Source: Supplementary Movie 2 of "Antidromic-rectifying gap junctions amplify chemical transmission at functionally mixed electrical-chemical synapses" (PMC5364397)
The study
The authors work on the escape circuit of the nematode Caenorhabditis elegans. A pair of premotor interneurons (AVA) contacts A-type motor neurons through both chemical synapses and gap junctions (electrical synapses). They record from these neurons, disrupt one or the other type of synapse genetically, and test how worms respond to touch.

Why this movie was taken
It is the wild-type reference for a set of touch-response movies of mutant, knockdown and rescued worms. A single worm is filmed in one transmitted-light, greyscale view, with no fluorescent marker. According to the methods, the assay uses L4-stage worms touched on the head with a platinum wire and watched under a stereomicroscope; the caption calls it a nose touch. The paper scores the dorsoventral tail swings made in response to each touch. Frame interval, playback speed and scale are not given, and no clock or scale bar is visible in the first and last frames. The file has 435 frames, of which only about 52 are distinct, so many are repeats.

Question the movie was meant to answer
How does a wild-type worm move before and after a touch to the nose?

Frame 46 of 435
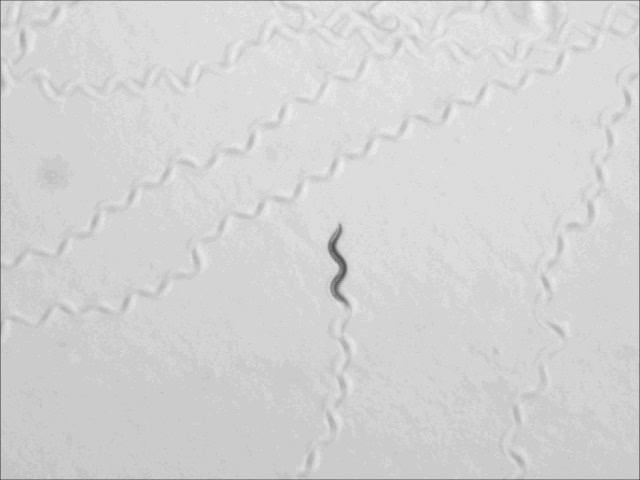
The worm is crawling forward undisturbed, with its escape circuit presumably quiet. Its body holds a smooth bend of about two waves, and a groove of matching undulations trails from one end while the agar beyond the other is unmarked. The worm therefore came from the grooved side, so the leading end is most likely the head. The older grooves nearby record earlier crawling.

From other work, each bend comes from body-wall muscle contracting on one side, dorsal or ventral, while GABAergic D-type motor neurons relax the other. Cholinergic B-type motor neurons, under AVB and PVC interneurons, drive waves from head to tail, pushing the worm forward. A-type motor neurons, under AVA, drive waves from tail to head for backing up. Touch to the head or nose excites mechanosensory neurons (such as ALM and AVM, or ASH and FLP), which recruit AVA and suppress the forward program.

The touch will test the AVA-to-A-type link, which combines chemical synapses and gap junctions; tail swings serve as its behavioural readout. No wire is visible yet, so this is the baseline. Neuronal activity can only be inferred here from posture and movement.

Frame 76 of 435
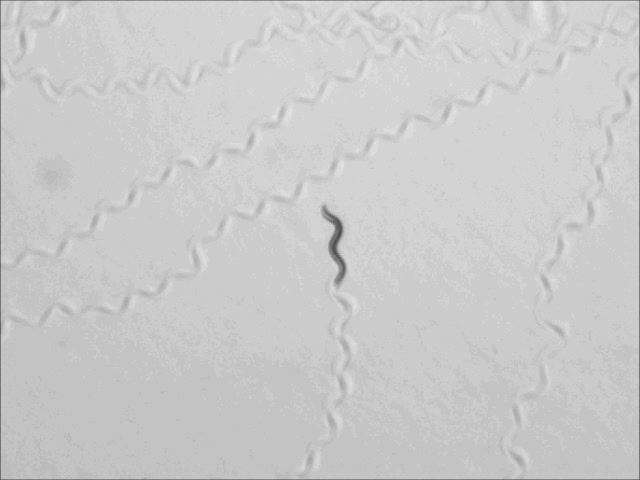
The worm is still in its forward program, and its movement now confirms the head: the leading end has advanced onto unmarked agar by roughly a quarter of a body length, while the tail has left a fresh piece of groove. The head has swung from one side to the other and started a new bend, and the bends behind it stay almost fixed on the agar as the body threads through them. Relative to the body, the wave is therefore travelling from head to tail, by about half a cycle, with little slip. The groove probably helps by resisting sideways sliding, so that bending becomes thrust.

In other work, head motor circuits set the leading bend, and B-type motor neurons pass it backward partly by sensing the bend of the segment in front. That is probably happening here, with AVA and the A-type neurons contributing little. No wire or reversal is visible, so this remains the pre-touch baseline.

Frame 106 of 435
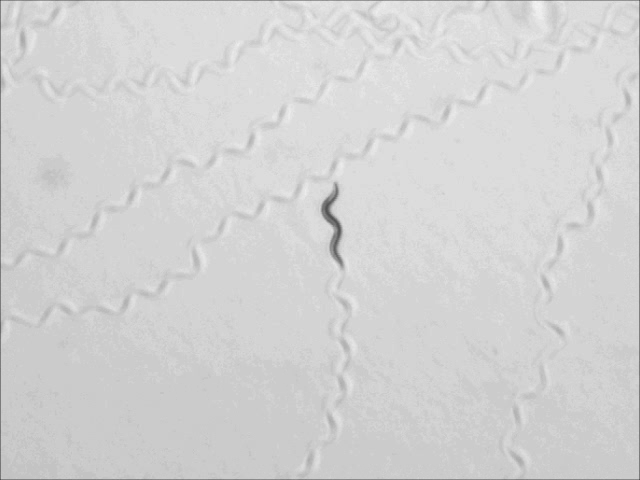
The worm keeps crawling forward, and another half-cycle or so of its rhythm carries it about a quarter of a body length, much as in the previous interval. The head first hooks across to the opposite side, then extends forward, leaving a new bend in the neck where the nose had been. Head and neck muscles on the two sides have probably alternated to make that bend, which B-type motor neurons should now relay backward.

The bends behind it again hold their places on the agar while the body slides through them. The tail changes direction as it follows the same path, so its sideways movement here is the end of the forward wave. Tail movement alone therefore does not signal escape; a tail-to-head wave with backward travel would.

The nose has almost reached an older groove without visible hesitation or reversal. No wire is visible, so there is still no behavioural sign that AVA has taken over.

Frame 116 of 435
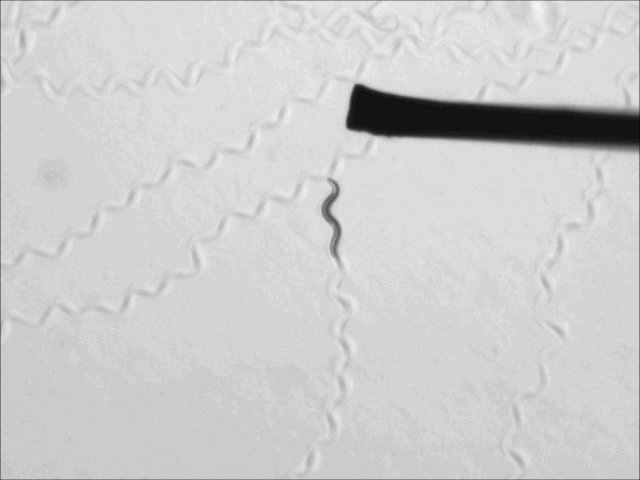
The worm is still running its forward program, even though the platinum wire has now come in ahead of it. The wire's tip is a little over half a body length from the nose, so no touch has been delivered. The body has threaded forward by about a twentieth of its length, slightly less than its earlier average over the same number of frames. Its mid-body bends keep their places on the agar, and the tail has slid up along the same path. At the front, the head has curled toward the opposite side and the nose has reached the older groove. This is probably the next alternation of head and neck muscles, since similar hooks came before the wire appeared; a turn along the groove is also possible.

Nose-touch neurons such as ASH and FLP are known to respond to mechanical force at the nose, so a wire at this distance should leave them largely unstimulated. The lack of a clear pause or reversal fits that, and suggests AVA has not yet taken over.

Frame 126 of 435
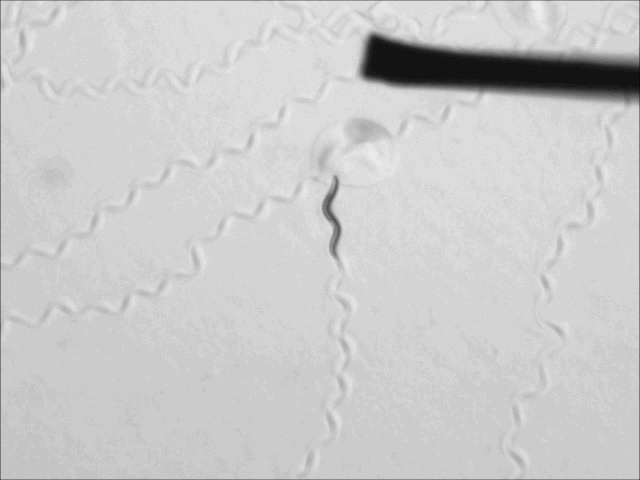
The touch has probably just been delivered, and the worm has stopped advancing without yet visibly backing up. The wire has withdrawn beyond a fresh dent in the agar, and the dent's rim lies at the nose. Contact itself was not captured, so the stimulus could be direct force on the nose, the agar deforming beneath it, or both.

The nose hook has unbent, leaving head and neck straighter. The mid-body bends and tail remain almost where they were, whereas the previous interval of similar length carried the body forward by about a twentieth of its length, and earlier ones averaged slightly more. This fits a pause in the forward program, with ASH, FLP or other touch neurons probably beginning to recruit AVA while AVB-to-B-type drive weakens. The head could also have been displaced by the wire, or be making an ordinary swing.

The tail has made no obvious swing, so A-type output driving a tail-to-head wave is not yet evident.

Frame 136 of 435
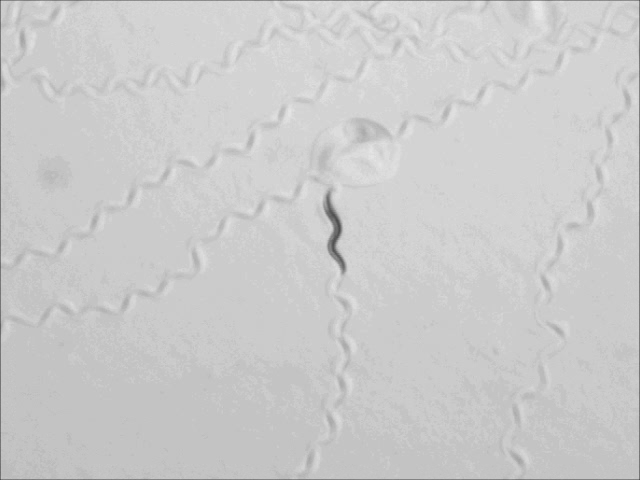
The worm has switched from forward crawling to backing up, the first behavioural sign that AVA has probably taken command. With the wire gone, the nose has pulled back from the rim of the dent, and the tail has pushed into the groove it left on the way in; the body has moved backward by roughly a seventh of its length, already further than it crawled forward in a comparable interval. The mid-body bends stay nearly fixed on the agar while the body slides tail-first through them, so along the body the wave now travels from tail to head. This active retreat, with the wire already clear, supports the earlier pause as the start of the touch response.

Underneath, touch neurons have probably excited AVA, and A-type motor neurons now pass each bend forward while AVB and B-type drive is suppressed. The tail has followed only part of one bend, about a quarter-cycle, so no full swing has yet been made. Reversal alone cannot separate the chemical from the electrical contribution of AVA.

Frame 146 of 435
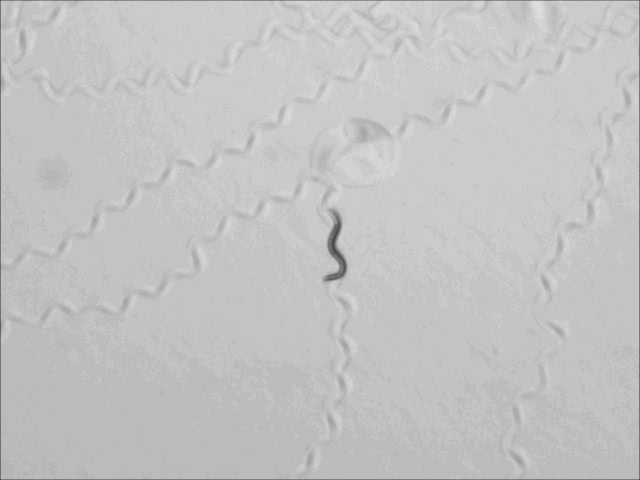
The worm is now in full reversal and has made its first clear tail swing, the behaviour this assay scores. The tail has hooked sharply toward the opposite side, almost at right angles to the body, while the head has drawn back by about a quarter of a body length, leaving its track exposed beside the dent. The mid-body bends still hold their places on the agar, so the body wave has moved roughly half a cycle from tail to head. The retreat also looks faster than forward crawling, though repeated frames make the speed approximate.

The tail tip reaches slightly beyond the old groove and bends more steeply than it does, so the worm is probably bending its tail actively rather than simply retracing its path. Strong AVA drive onto posterior A-type motor neurons, with contralateral muscle relaxed through D-type neurons, would produce this. Dorsal and ventral cannot be told apart here, and the swing does not yet reveal how chemical and electrical synapses share the work.

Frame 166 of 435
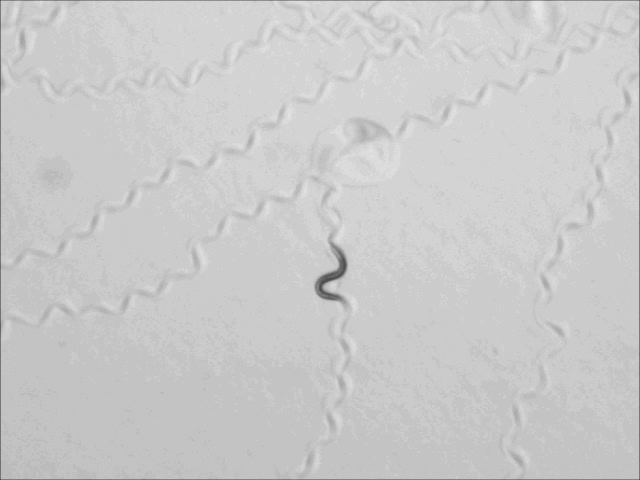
The worm sustains its reversal and makes a second tail swing, opposite in direction to the first. The tail curls around and sweeps across until its tip meets the old groove, while the head withdraws by a further third or so of a body length. The bend from the first swing stays in place on the agar but now lies in the front half of the worm, so it has been relayed tail to head as the body slid through it.

The new bend is much deeper than the forward-crawling groove and lies well outside it. This strengthens the earlier inference that the tail is bent actively. Posterior A-type motor neurons for the dorsal and ventral muscles are probably taking turns under persistent AVA drive, with D-type neurons relaxing the opposite side. Stronger excitation of the muscles could account for the deeper bend, although less support outside the groove may also contribute.

The wire has been gone since before the retreat began, so the circuit is maintaining the response without visible further stimulation.

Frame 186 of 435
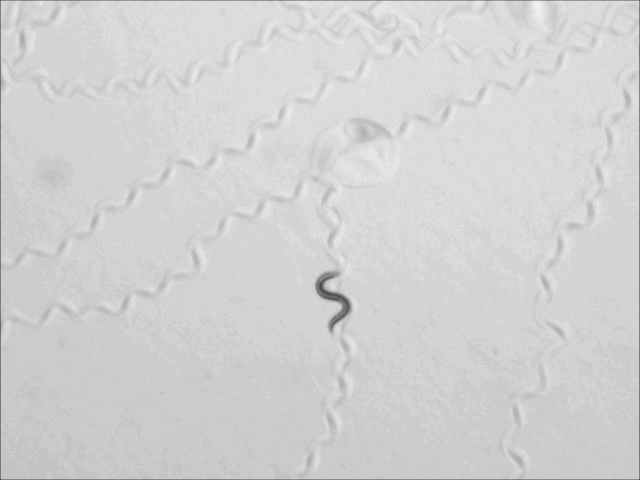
The reversal is still running, and the worm makes a third tail swing, again opposite to the one before. The tail first hooks around, then extends into the opposite bend as the head draws back by a little over a third of a body length, much as in the previous interval. The second swing's bend has kept its place on the agar and now lies just behind the head, so the wave has advanced roughly half a cycle from tail to head. A-type motor neurons to the dorsal and ventral muscles are probably taking turns. In other work these neurons oscillate on their own, and active AVA strengthens that rhythm and sustains reversal (PMC5780044). The continued retreat therefore fits lasting AVA drive, but the alternation need not come from AVA itself.

Unlike the second bend, this one lies close to the old groove, which may be guiding it; the return to the track does not by itself mean weaker drive.

The head follows the body's path to within about 3% of a body length, whereas in forward crawling the nose departed from it by about 8%. In other work, tyramine from RIM suppresses head movements during touch-evoked reversals by relaxing neck muscles through the LGC-55 channel (PMC4562599), which may be happening here.

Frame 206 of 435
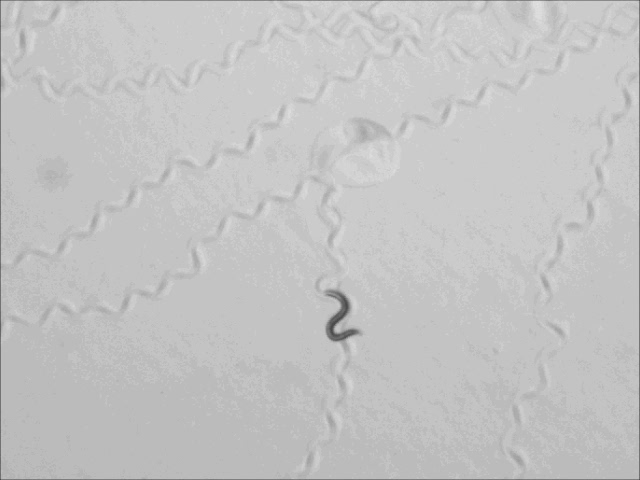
The reversal continues, and the worm makes a fourth tail swing, again opposite to the last. The tail first curls under, then extends across the old groove and ends beyond it, while the head draws back around the second swing's bend and leaves that loop as an empty track. The next bend has stayed in place on the agar but now lies in the worm's front half, so the tail-to-head wave has advanced by roughly another half-cycle.

The body has retreated by about a third of its length, close to the previous two intervals, but the second half of this stretch covers only about two-thirds as much as the first. That may be a first sign of slowing, or the cost of deeper bends. AVA is probably still holding A-type motor neurons active, with dorsal and ventral muscle alternating. Because the tail has left the groove again, the groove can at most have guided the third swing; it does not set this rhythm.

The head still follows the body's path, with no deep head bend that would suggest a turn ending the reversal.

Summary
A crawling worm runs one of two competing motor programs. In other work, AVB and B-type motor neurons drive head-to-tail waves for forward travel, while AVA and A-type motor neurons drive tail-to-head waves for retreat. From frames 46 to 106, the undisturbed worm advanced about half a body length, its bends nearly fixed on the agar as the body threaded through them. The wire was ahead of it at frame 116. By frame 126 a fresh dent lay at the nose, and the worm had stopped advancing. Touch neurons had probably begun recruiting AVA. By frame 136 it was backing up, and clear, alternating tail swings followed by frames 146, 166, 186 and 206, with two more by about 226 and 256. Each bend stayed in place on the agar while the body slid tail-first through it, so the wave ran from tail to head. The retreat continued with no wire present, which suggests that AVA drive outlasted the stimulus. It ended at about frame 256 in an omega turn: the head bent deeply, crossed the body by frame 276, and led the worm forward on a new course about 110° from the old one. Neuronal activity is inferred from behaviour throughout.

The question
Before touch, the wild-type worm crawls steadily forward with shallow bends (frames 46–116). Afterwards it pauses (126), reverses (136), makes six alternating tail swings while retreating about two body lengths (to about 256), makes an omega turn (256–306) and crawls away. This answers how the worm moves before and after touch. The contact itself was not captured, and real speed cannot be given. Touch-evoked omega turns begin with a ventral head bend in other work (PMC3614513). If that holds here, the first, third and fifth swings, which curve the same way as the turn, were ventral. One wild-type worm cannot show variability or separate chemical from electrical transmission. The paper's movies of worms with AVA knockdown of *unc-17* or *unc-7*, and of an *lgc-46* mutant, each show a shorter retreat, about a body length or less, without a closed omega turn. That fits both types of synapse contributing, but each is a single animal.

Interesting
1. The worm bends more deeply in reversal than in forward crawling, and its tail leaves the groove (166, 206). The forward bends were made on unmarked agar, so the groove cannot explain why they were shallow. A-type output may excite muscle more strongly. The difference is clear, its cause uncertain. Image muscle calcium in both directions.

2. The worm retreats more than twice as far per movie frame as it advanced (46–106 versus 136–206), then slows between about 196 and 256. After the turn it crawls forward at nearly twice its earlier rate. Touch may set a faster state that outlasts the reversal. The ratios are fairly sure if the images were evenly timed. Film at a known frame rate while imaging AVA calcium, then silence AVA mid-reversal.

3. During retreat the nose stays within about 3% of a body length of the body's path, against about 8% in forward crawling, until the deep head bend of the omega turn. Tyramine from RIM is known to suppress head movement through LGC-55 (PMC4562599) and to deepen the ventral turn through SER-2 (PMC3614513); passive trailing of the head is the alternative during retreat. Confidence is moderate for the movement and low for its cause. Compare *tdc-1*, *lgc-55* and *ser-2* mutants at higher magnification.

